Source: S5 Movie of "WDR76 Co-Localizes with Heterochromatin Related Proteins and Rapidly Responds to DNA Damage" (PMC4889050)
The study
The authors look for the protein partners of human WDR76, a poorly characterised protein, and use live imaging with laser-induced DNA damage to examine where it is in the nucleus compared with known DNA repair proteins and heterochromatin proteins.

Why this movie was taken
It is a tag-swap control. In the other movies WDR76 carries the Halo tag and its partner the CLIP tag; here they are exchanged. Live human HEK293T cells were transfected with Halo-RPA1 (a known DNA repair protein) and CLIP-WDR76, and treated with Hoechst to sensitise DNA to the laser. A 405-nm laser was aimed at a stripe of about 1 x 9 µm in the nucleus for about 5 s. Left panel: Rpa1, red (Halo ligand TMRDirect). Middle: Wdr76, green (CLIP-Cell 505). Right: merge. Spinning disk microscope, 40x objective. The printed clock runs from 0 to 62 sec over 63 frames, about 1 s apart. The exact frame of the laser exposure is not stated; no scale bar.

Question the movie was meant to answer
With the tags exchanged, does the distribution of either protein in the nucleus change after laser microirradiation, and if so where, when and how strongly for each?

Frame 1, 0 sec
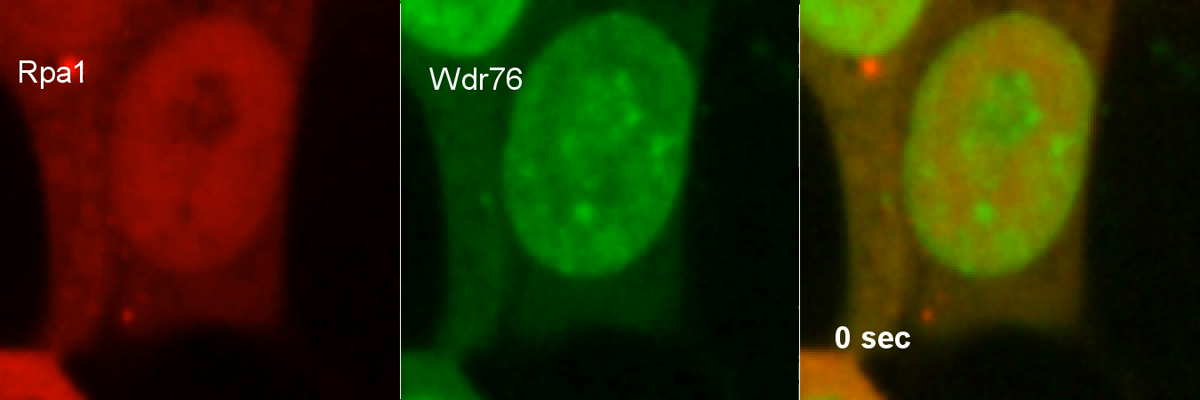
Two proteins are being watched in the nucleus of a living HEK293T cell. RPA1 is the large subunit of RPA, the trimer that coats single-stranded DNA exposed during replication and repair. WDR76 is a WD40-repeat protein; such propellers usually serve as docking platforms, and other work links WDR76 to chromatin and DNA damage responses. Hoechst sits in the DNA, so a 405-nm stripe should produce a mixture of breaks and base damage there. A protein that binds the lesions, or the chromatin and repair factors around them, should be trapped and build up along the stripe, drawn from the mobile nuclear pool.

At present the nucleus looks undamaged, with neither protein forming a stripe. Rpa1 is spread fairly evenly through the nucleoplasm, as expected for a largely unbound reserve, and is depleted from an irregular region that is probably a nucleolus. It also fills the cytoplasm at a lower level, perhaps because of overexpression. Wdr76 is more strongly nuclear and less even: it gathers in small foci, some within or around the Rpa1-poor region, others toward the nuclear edge and one isolated lower in the nucleus. These could be heterochromatin or nucleolus-associated sites, but no marker here identifies them. The two proteins therefore start with different distributions, so recruitment must be judged against each one's own baseline.

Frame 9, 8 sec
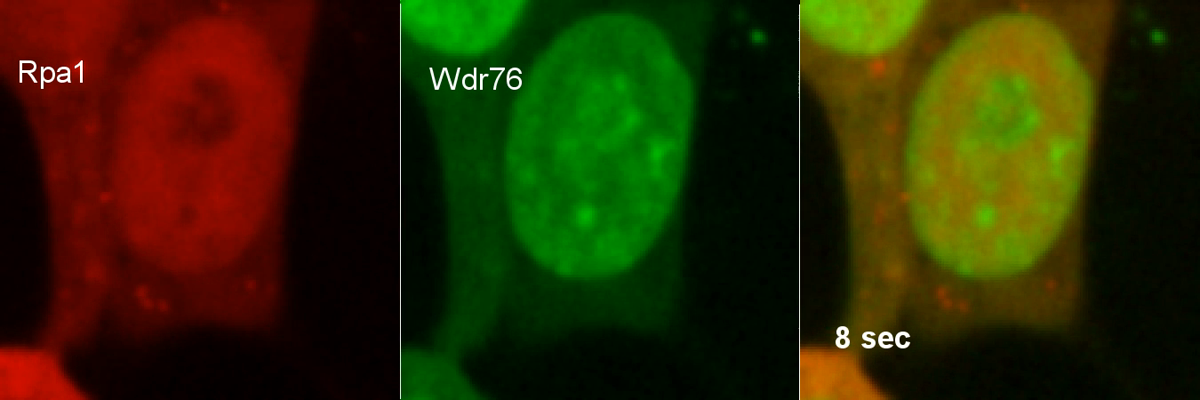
Neither nuclear pool has responded yet. Rpa1 is still spread through the nucleoplasm and low in the probable nucleolus, and Wdr76 keeps the same foci in the same places, with no stripe of either. Either the DNA has not been hit yet or too little protein has been trapped to see, and these frames cannot tell which. The persistence of the Wdr76 foci suggests they are anchored to stable nuclear structures, although their individual molecules may still exchange quickly.

What moves is cytoplasmic: small Rpa1-channel puncta shift and come in and out of focus within seconds beside the nucleus. One lies against the nuclear rim at about 4–5 sec and is gone from there by 7 sec, so it is more likely a passing particle than a repair focus. They have no clear Wdr76 counterpart and are probably endosomes or lysosomes holding TMR ligand or degraded Halo-RPA1, though no organelle marker confirms this.

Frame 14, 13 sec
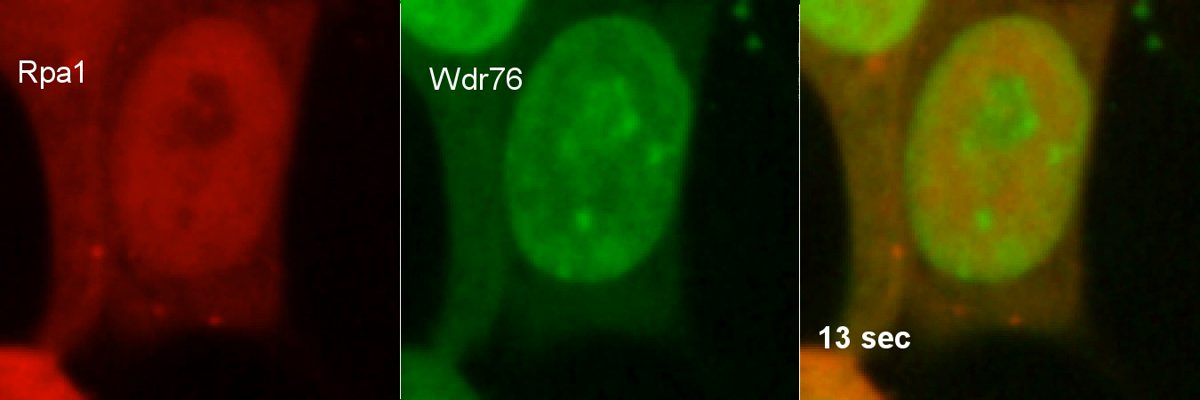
The laser has now reached the nucleus, although neither protein has yet been recruited. Wdr76 was steady to 12 sec, but at 13 sec it drops about 12% in a broad band across the nucleus, between the probable nucleolus and the isolated lower focus, against about 3% nearer the far nuclear pole. A sudden band-shaped loss with no gain elsewhere is best explained by 405-nm light bleaching the CLIP dye, so the hit probably fell between the 12- and 13-sec images. The band is much wider than a 1-µm stripe, as expected if mobile Wdr76 diffuses through the beam during the exposure and mixes with its surroundings.

The Wdr76 foci persist, including the dimmed one near the nuclear edge and the isolated lower one, which fits stable nuclear structures that share in the bleaching. Rpa1 has not dimmed and stays dispersed; its dye may resist the light, or its image may have been taken just before the flash. The nucleus also shifts more than usual in this one step, so imaging may have paused during the 5-s exposure and the clock may hide a few seconds.

The Rpa1-channel puncta keep moving through the cytoplasm, consistent with vesicle traffic unrelated to repair.

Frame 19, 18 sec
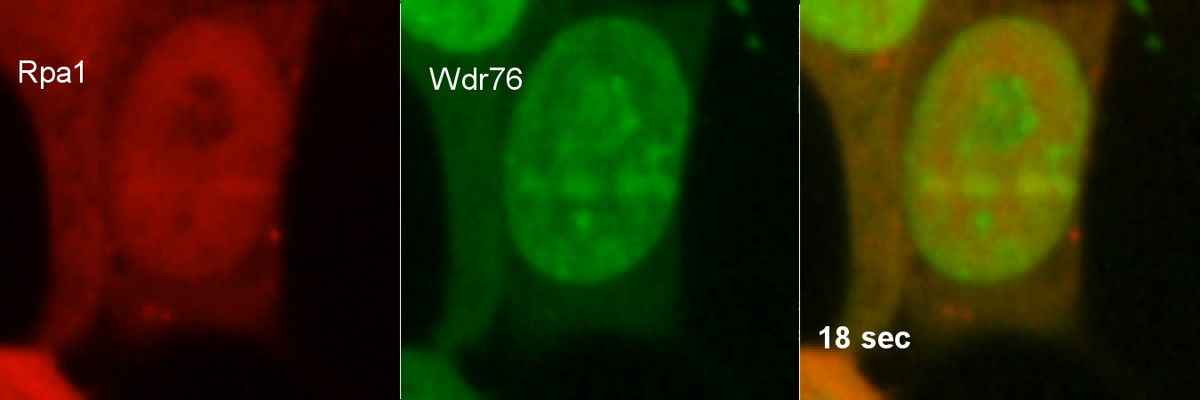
Both proteins are now being trapped on a track of damaged DNA, Wdr76 faster and more strongly. Wdr76 already stands above its bleached surroundings at 14 sec, one image after the laser dimmed it, and by 18 sec it is about 24% brighter than the adjacent nucleoplasm, in a band between the probable nucleolus and the isolated lower focus. Rpa1 edges up along the same line from about 15 sec and is convincing at 17–18 sec, about 9% above its surroundings and strongest toward one nuclear edge. Wdr76's older foci stay put and have no Rpa1 counterpart, so bleed-through is an unlikely source of the Rpa1 stripe.

Rpa1 dims slightly in the damaged half at 14 sec, one image later than Wdr76 did, so its 13-sec image probably preceded the flash. About a second of its apparent lag may therefore be sampling; the difference in rate is the firmer result. Within seconds, diffusing Wdr76 must be binding something created there, perhaps PAR-modified chromatin or early repair proteins. In other work, RPA loading on resected break ends usually takes minutes, so this early Rpa1 may reflect short single-stranded repair intermediates or protein contacts. The Wdr76 band is patchy, partly because Wdr76 was already uneven along this line before the hit.

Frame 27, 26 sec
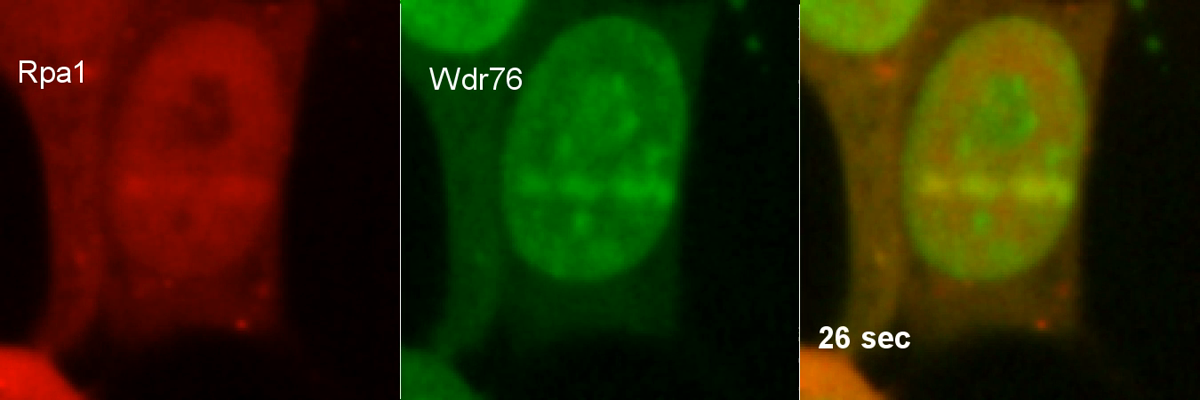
Rpa1 is now catching up: from 18 to about 22–23 sec its excess over the adjacent nucleoplasm nearly doubles, from 9% to about 16%, and the band spans nearly the whole nucleus before changing little to 26 sec. Wdr76 also keeps loading, from about 24% to 31%, and remains the more contrasted of the two. The band-shaped dimming of Wdr76 had already appeared by 13 sec, so if that was the laser, nearly all of this gain came after the light stopped. Diffusing molecules are still finding binding sites, or repair processing is creating new ones.

Rpa1 is strongest toward the two ends of the track, where Wdr76 is also rich, and dips between them near a weak stretch of Wdr76, so both probably follow local lesion or chromatin density; this overlap does not show that they bind each other. Neither nucleoplasmic pool is obviously drained, so only a small fraction is trapped.

Wdr76's isolated lower focus persists and coincides with a small Rpa1-poor spot, as in the larger probable nucleolus. This favours a nucleolus-associated site, not one of damage.

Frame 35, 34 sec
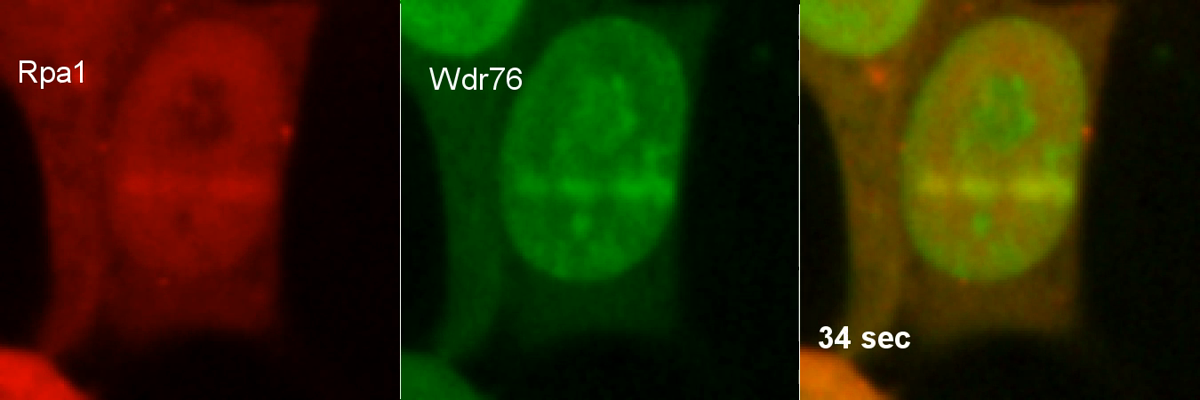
The two proteins now part in their timing: Wdr76 reaches its maximum on the damaged chromatin while Rpa1 is still loading. Wdr76 rises a little further to a peak at about 29–30 sec, roughly one-third above the adjacent nucleoplasm, and then holds level to 34 sec. Its fast phase is therefore over within about 15 sec of its first appearance; binding and release may now roughly balance, or the molecules may simply be staying bound. Rpa1 keeps climbing slowly, from about 16% to 19% above its surroundings, as expected if it binds something made more gradually, such as short stretches of single-stranded DNA.

The brighter segments and weaker gaps keep their positions within the nucleus, and neither band widens measurably. This suggests that the binding sites are fixed to chromatin that moves little on this timescale. In other work, damaged chromatin labelled directly expands within seconds to minutes (PMC12913851), but any such expansion is not resolved here.

Wdr76 also remains at its nucleolus-associated sites, so recruitment has not emptied them. The Rpa1-channel puncta now at the nuclear margins lie off the track and lack Wdr76, consistent with cytoplasmic vesicles lying against the nucleus.

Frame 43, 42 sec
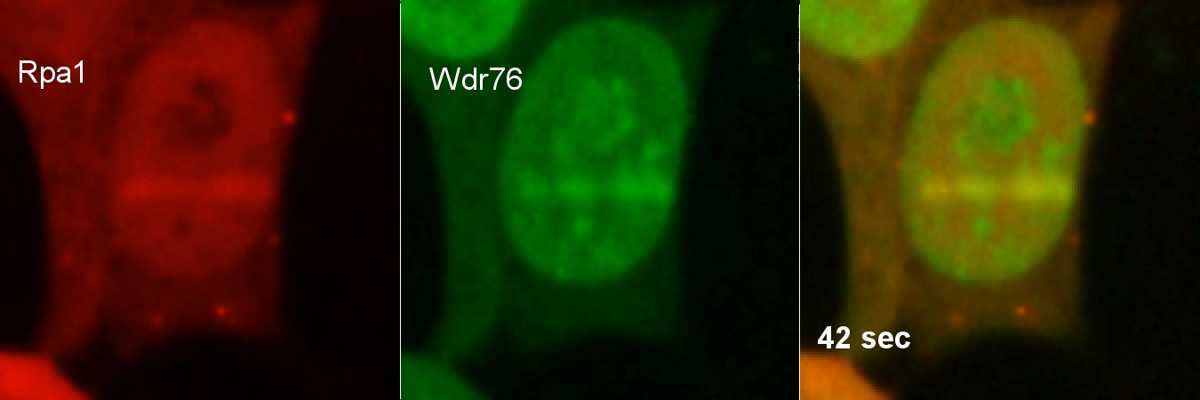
Wdr76 stays level on the damaged chromatin while Rpa1 goes on loading, so the difference between them narrows. From 34 to 42 sec Wdr76 holds at roughly 32% above the adjacent nucleoplasm, and Rpa1 rises from about 19% to 22%. Recruitment has thus lasted well beyond the roughly 5-s exposure, so it is not a brief flash effect, although individual molecules may still be exchanging. Wdr76's level signal means that its binding sites are neither growing nor being lost overall, whereas those for Rpa1 still accumulate.

Rpa1's gain is the tail of one slowing rise, with no abrupt second wave of the kind that extensive resection might produce. In other work that usually takes minutes, so its absence here is not surprising. Slow growth of short single-stranded repair intermediates would fit, as would Rpa1 joining a repair complex that assembles gradually; the frames cannot separate these.

The segments of both tracks and Wdr76's nucleolus-associated foci keep their places and contrast through 42 sec, with no sign that either protein is being redistributed along the damage.

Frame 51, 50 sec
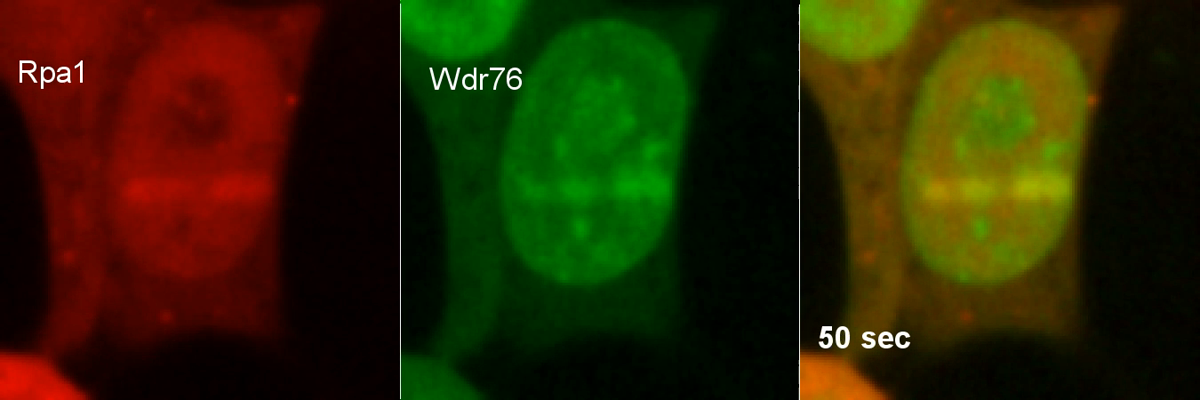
Rpa1 has now levelled off as well, and for a few seconds both proteins sit on a plateau. From about 42 sec Rpa1 stays about 22% above the adjacent nucleoplasm, some 25–30 sec after it began to gather and well after Wdr76 reached its own peak. Wdr76 holds near 32% until about 47 sec and reads about 30% at 48–50 sec; this is hardly more than frame-to-frame variation, so it could be the first sign of release or nothing.

Rpa1's band is strong on either side of a weak stretch, roughly where Wdr76 is also weak. This gap has been there since the band formed and has about the same relative depth, so Rpa1 has not been redistributed. It probably marks chromatin with few binding sites for either protein, perhaps because DNA or Hoechst is sparse there, and it limits Rpa1 more than Wdr76. Neither end of the track shows a clear change in the balance of the two proteins.

There is no second wave of Rpa1 loading, and Wdr76 keeps its nucleolus-associated foci.

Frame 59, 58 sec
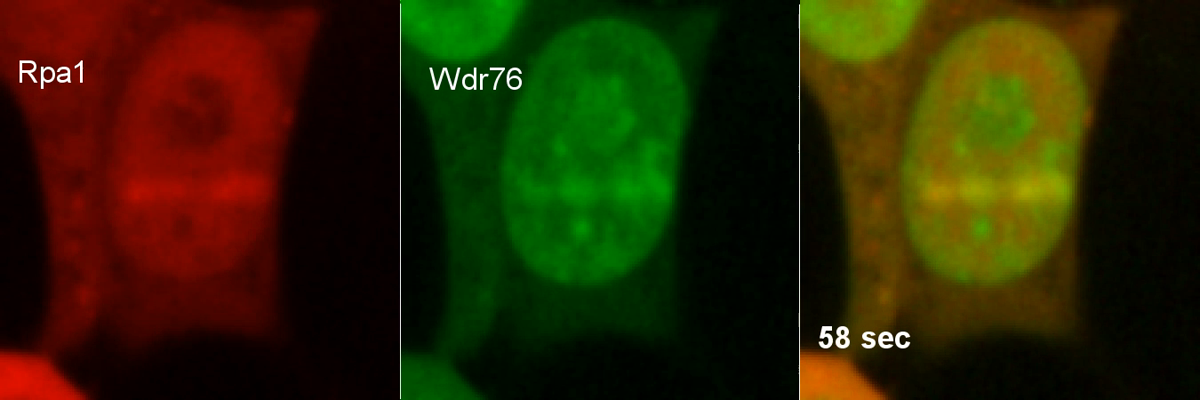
Wdr76 is now beginning to leave the damaged chromatin, slowly, while Rpa1 stays. Wdr76's excess over the adjacent nucleoplasm slides from about 30% at 49–51 sec to 27% at 53–55 sec and 26% at 57–58 sec, a gradual loss spread over most of the track. Rpa1 keeps its 22% throughout. Bleaching of the whole nucleus is an unlikely cause, because the band fades relative to the nucleoplasm beside it. A focus change is also unlikely, because Rpa1 on the same track and Wdr76's isolated focus keep their contrast.

The early signal or partner that drew Wdr76 in may therefore be decaying or being removed while whatever holds Rpa1 persists. PAR, for example, is known from other work to be made and degraded quickly, but nothing here reports it. Most trapped Wdr76 remains, in the same segments as before, and the shared weak stretch is still there, so binding sites are being lost or vacated without moving.

One Rpa1-channel punctum touches the nuclear margin at the end of the track at 55 sec and is gone by 57 sec, without Wdr76. It is probably another passing vesicle, not a repair focus.

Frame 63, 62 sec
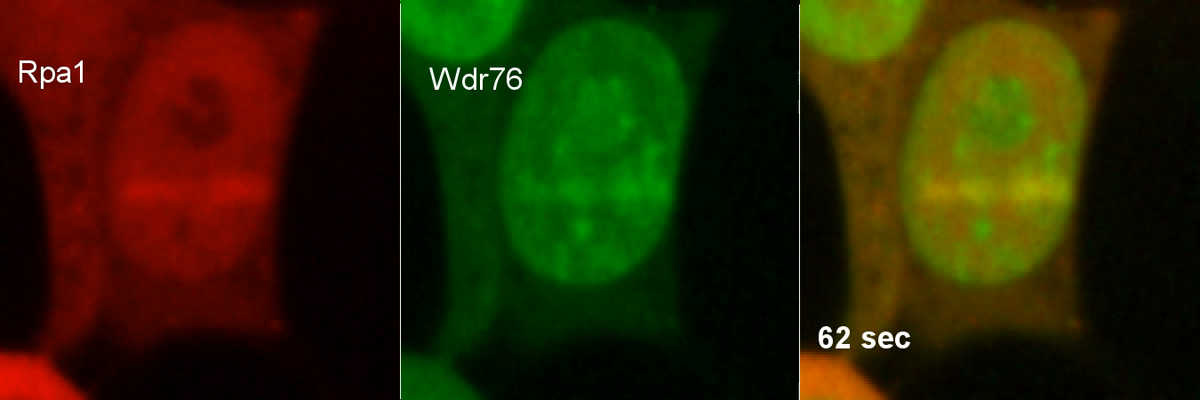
Wdr76 goes on leaving the damaged chromatin a little, while Rpa1 holds its place. By 60–62 sec Wdr76 is about 25% above the adjacent nucleoplasm, so roughly four-fifths of its plateau gain is still there, about 48 seconds after it first appeared. Rpa1 is at its highest level, about 22%, with the same two stronger segments, so the two bands end almost equally contrasted. The steady Rpa1 band and unchanged nuclear detail argue against a focus shift and favour slow net release of Wdr76. Rpa1 shows no late surge, so this minute gives no evidence of extensive resection.

With the tags exchanged, then, both proteins still accumulate along the stripe: Wdr76 faster and more strongly, then slowly declining; Rpa1 more slowly and persistently. Wdr76's nucleolus-associated foci remain. In the companion recording with the original tags, Wdr76 likewise peaks early and then fades while Rpa1 keeps building for longer, so neither the tag nor the dye is likely to cause the recruitment or the difference in timing. Sharing a track does not establish direct binding, and one nucleus of each kind cannot show how consistent the kinetics are.

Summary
WDR76 and RPA1 move through the nucleus as mobile pools, and damaged chromatin traps part of each. To 12 sec neither forms a stripe: Rpa1 is diffuse and low in a probable nucleolus, while Wdr76 also occupies foci there and elsewhere. At 13 sec Wdr76 dims about 12% in a broad band, most likely bleaching by the laser, which places the hit between the 12- and 13-sec images. Wdr76 gathers on the track from about 14 sec, reaches half its gain by about 17 sec and peaks near 29–30 sec at roughly one-third above the adjacent nucleoplasm. Rpa1 becomes convincing at 17–18 sec, reaches half its gain at about 21 sec and levels off only after about 42 sec, at roughly 22%. From about 48 sec Wdr76 declines slowly, keeping about four-fifths of its gain at 62 sec, while Rpa1 holds. Segments and gaps stay in place, as expected if the binding sites are fixed to chromatin, and Wdr76 keeps its older foci. Rpa1 shows one slowing rise without a late surge, so extensive resection is not evident, though in other work that usually takes minutes. The bands do not show how fast individual molecules exchange.

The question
Yes: with the tags exchanged, both proteins redistribute to the stripe. Wdr76 loads faster and more strongly (peak about 33% over its surroundings), then partly declines; Rpa1 loads more slowly and modestly (about 22%) and persists, so the two end almost equally contrasted. Most of each pool stays outside the stripe. The companion recording with the original tags shows the same pattern, so a tag or dye effect is unlikely. Limits: the exposure is dated only by bleaching, imaging may have paused during it, the Rpa1 image may sample the hit up to a second later, and this is one nucleus.

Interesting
1. Wdr76 has foci in Rpa1-poor regions, including the isolated lower one, and keeps them during recruitment. It may have a separate nucleolus-associated role. The persistence is clear; the identity is only probable, since human WDR76 also forms nuclear foci under replication stress or proteasome inhibition (PMC4389229). Test with a nucleolar marker such as fibrillarin and by FRAP of the foci.

2. Wdr76 reaches half its gain several seconds before Rpa1 and peaks more than 10 sec earlier. It may recognise an early signal, such as PAR, rather than single-stranded DNA. I am confident of the difference in rate in this nucleus, less so of any difference in onset, and unsure of the cause. Test with many timed, normalised nuclei, PARP inhibition and RPA1 depletion.

3. Wdr76 starts to leave while Rpa1 stays. The early signal could be decaying while RPA-binding intermediates persist. The late decline is gradual, is not shared by Rpa1 and recurs with the original tags, so I think it is real; its mechanism is open. Test with longer recordings, FRAP on the stripe and inhibition of PAR degradation.

